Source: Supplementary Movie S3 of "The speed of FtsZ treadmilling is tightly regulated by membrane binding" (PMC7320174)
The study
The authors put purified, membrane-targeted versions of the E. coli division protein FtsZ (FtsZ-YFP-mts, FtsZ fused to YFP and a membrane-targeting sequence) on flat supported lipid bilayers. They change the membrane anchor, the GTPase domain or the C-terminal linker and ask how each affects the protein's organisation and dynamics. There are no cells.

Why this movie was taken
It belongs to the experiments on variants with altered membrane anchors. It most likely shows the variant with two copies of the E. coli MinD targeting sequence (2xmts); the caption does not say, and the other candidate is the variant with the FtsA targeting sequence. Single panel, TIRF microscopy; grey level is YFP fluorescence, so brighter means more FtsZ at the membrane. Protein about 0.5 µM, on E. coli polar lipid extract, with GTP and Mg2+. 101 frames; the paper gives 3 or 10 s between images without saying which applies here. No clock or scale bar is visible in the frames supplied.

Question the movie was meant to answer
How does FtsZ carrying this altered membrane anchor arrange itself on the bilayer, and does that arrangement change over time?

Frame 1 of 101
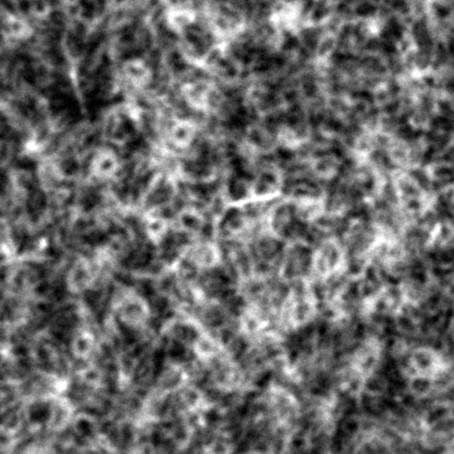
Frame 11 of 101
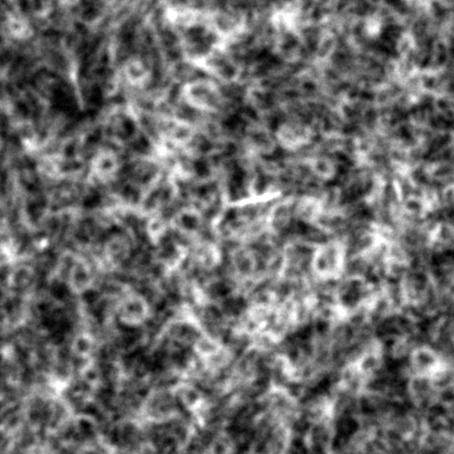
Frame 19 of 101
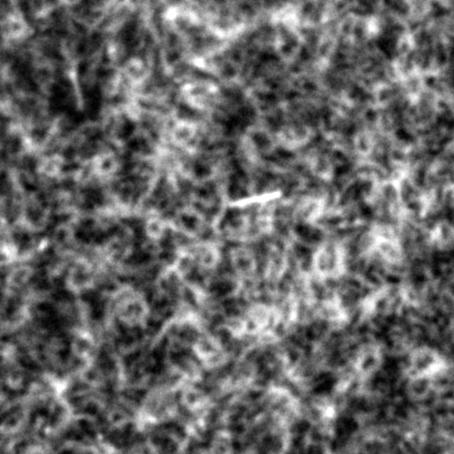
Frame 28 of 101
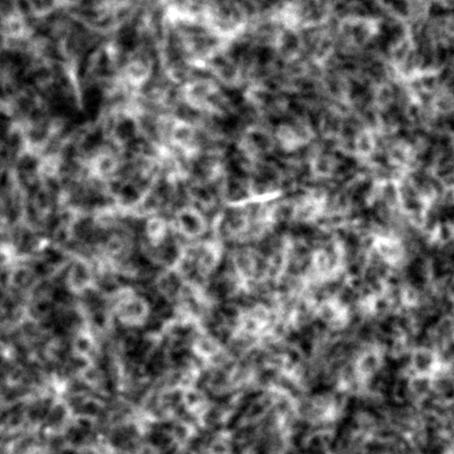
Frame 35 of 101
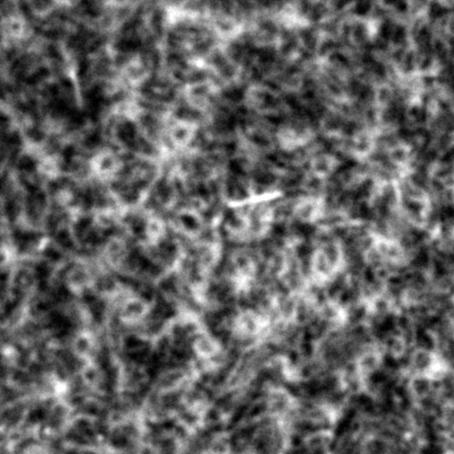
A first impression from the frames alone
A few ring sites outlast about three turnovers of rim pattern while neighbouring mesh is redrawn. Seen in frames: rings at these sites can be recognised at nearly the same place from early to last frames, although their rims and centres vary. My earlier notes put clockwise rim travel at about 12° per interval, so 100 intervals is roughly three turns. Neighbouring strands and other rings vanish within about ten intervals. Established: treadmilling filaments keep no subunit for long. Inference: either the rim acts as a template that re-seeds itself, or the bilayer has local features that hold or nucleate filaments. The background does not predict site memory that differs between rings of the same protein.

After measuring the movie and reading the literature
FtsZ rings outlive their own moving parts
In one five-minute movie, 10 of 12 clear rings of the bacterial division protein FtsZ stayed in place to the end while the pattern on persistent rings circled about two and a half times, but the mesh around them also largely stayed put, and a special membrane site was not shown.

First, what is missing: the cause cannot be settled here. There is no lipid image, no GTP washout, and no measurement of subunit exchange in this movie.

FtsZ filaments treadmill, growing at one end and shrinking at the other, so a ring built of them should replace its material continually. The first reader saw a few rings stay put throughout and asked whether the rim or the membrane remembers them.

The rings are real. The movie is the two-anchor variant, 300 s long. The three named rings are detected in 101 of 101 frames, and 10 of 12 strong starting rings last to the end. Movies scrambled in structure but with the same persistence at every spatial scale keep far fewer. All 14 whole-movie rings measured circulate clockwise, about 2.6 turns; static D212G rings show no consistent direction. So the shape outlives its moving pattern.

The contrast with the surroundings mostly fails. Mesh patches are not redrawn within ten intervals: correlation 0.80 against 0.83 at rings. After 88 frames it is 0.55 against 0.67 (p=0.03), and a third of mesh patches outlast the median ring. The whole network is a slowly changing track.

The evidence on membrane sites is divided. At a loose threshold, rings return to old sites no more often than in scrambled movies (19/70 against 94/383). At strict thresholds they do return more often (11/27 against 28/161, p=0.010; 5/15 against 5/54, p=0.033). By eye about four of the eleven are one ring that faded below threshold, most others look like mesh gaps, and about one resembles loss and re-formation. D299A shows no excess (1/14 against 9/97). I therefore count site memory as neither shown nor excluded. Full-life rings also wander less than others, which favours a distinct class, but the weaker tracks include false rings.

Persistence is not general. D299A keeps 8 of 16 rings, all rotating; FtsA-anchored rings rotate, yet only 1 of 20 lasts. With one movie per variant the anchor cannot be named as the reason.

The source paper reports no lifetimes in the parts read, though Fig 2C follows fixed circles for about seven minutes in other variants; its S2 and S4 supplementary images could not be opened. The same laboratory had described locally stable vortices in a rotating quasi-steady state with 11.5 s subunit residence, and another group rings lasting 5-6 min with monomers lasting about 7 s, with lifetimes reproduced by simulated curved active filaments. A self-maintaining vortex is the best-supported explanation (inference), and the core behaviour is already known. What remains new is limited to counts for this anchor in one movie.

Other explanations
1. Bilayer features hold or nucleate rings (about 0.2). For: a rod and dark patch are immobile; rims carry a fixed azimuthal pattern (54-84% of rim variance in 6 rings); at strict thresholds new rings arise within 6 px of ended tracks more often than in six surrogates: 11/27 v 28/161 (p=0.010) and 5/15 v 5/54 (p=0.033). Against: no excess at the loose threshold (19/70 v 94/383, p=0.65). Of the 11 strict returns, about four look on inspection like one ring that dipped below threshold (for example 311,134, detected throughout its gap; 384,421; 261,243; 72,230), most others look like mesh gaps, and about one (48,404) resembles loss and re-formation (by eye). No excess in S2: 1/14 v 9/97 and 0/8 v 5/26. Three correlated thresholds, uncorrected. Not shown, not excluded.
2. Two lifetime classes (about 0.3). For: at the looser ring threshold a mixture with an immortal fraction near 0.6 beats one exponential (LR statistic 3.3-10.5; n=23), and full-life rings wander less (0.94 v 1.39 px per 24 frames, n=19 v 75). So the first reader's refutation by equal wandering did not occur. Against: for strong rings the LR gain is 0.5-0.8 (n=12, low power); short tracks score lower (0.73 v 1.06), and 3 of 5 measured tracks that died do not rotate clockwise, so that class includes false rings.
3. Artefact: drift, bleaching, static background, repeated frames (below 0.05). Drift 0.6 px, frame differences steady, intensity down about 6%, under 0.2% saturated; rim patterns move.

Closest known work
PMC5979038 (opened): nearest; same lab, single-mts FtsZ-YFP-mts. 'Locally stable dynamic vortices'; single rings reach a 'quasi-steady state as rotating vortices', clockwise 3.9 deg/s; residence 11.5 s. Differs in anchor; passages read give no lifetime distribution.
PMC10709145 (opened): FtsA-anchored FtsZ; rings 'persisted for around 5-6 min' with monomer lifetime about 7 s; ring lifetimes in rotation periods agree with simulations of curved active filaments.
PMC6917738 (opened): ZapA slows network reorganisation about 4-fold without changing treadmilling or FRAP; rings transient without ZapA.
Left as new: only counts for the 2xmts anchor (10/12, 14/14) and the near-equal persistence of its mesh, both from one movie.

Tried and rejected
Drift, bleaching, saturation and repeated-frame checks: negative. A coarse lagged angular correlation underestimated rotation because of the fixed rim pattern; replaced by a filtered multi-lag estimate with planted controls. Overlapping ring-against-mesh patches replaced by an independent one-start test. My first statement that returns to old sites match surrogates holds only at the loose threshold: more surrogates showed a strict-threshold excess; inspection and S2 weakened it but did not remove it. The surrogate returns were not inspected by eye, so the correction for dipping rings is one-sided and no corrected p is given.

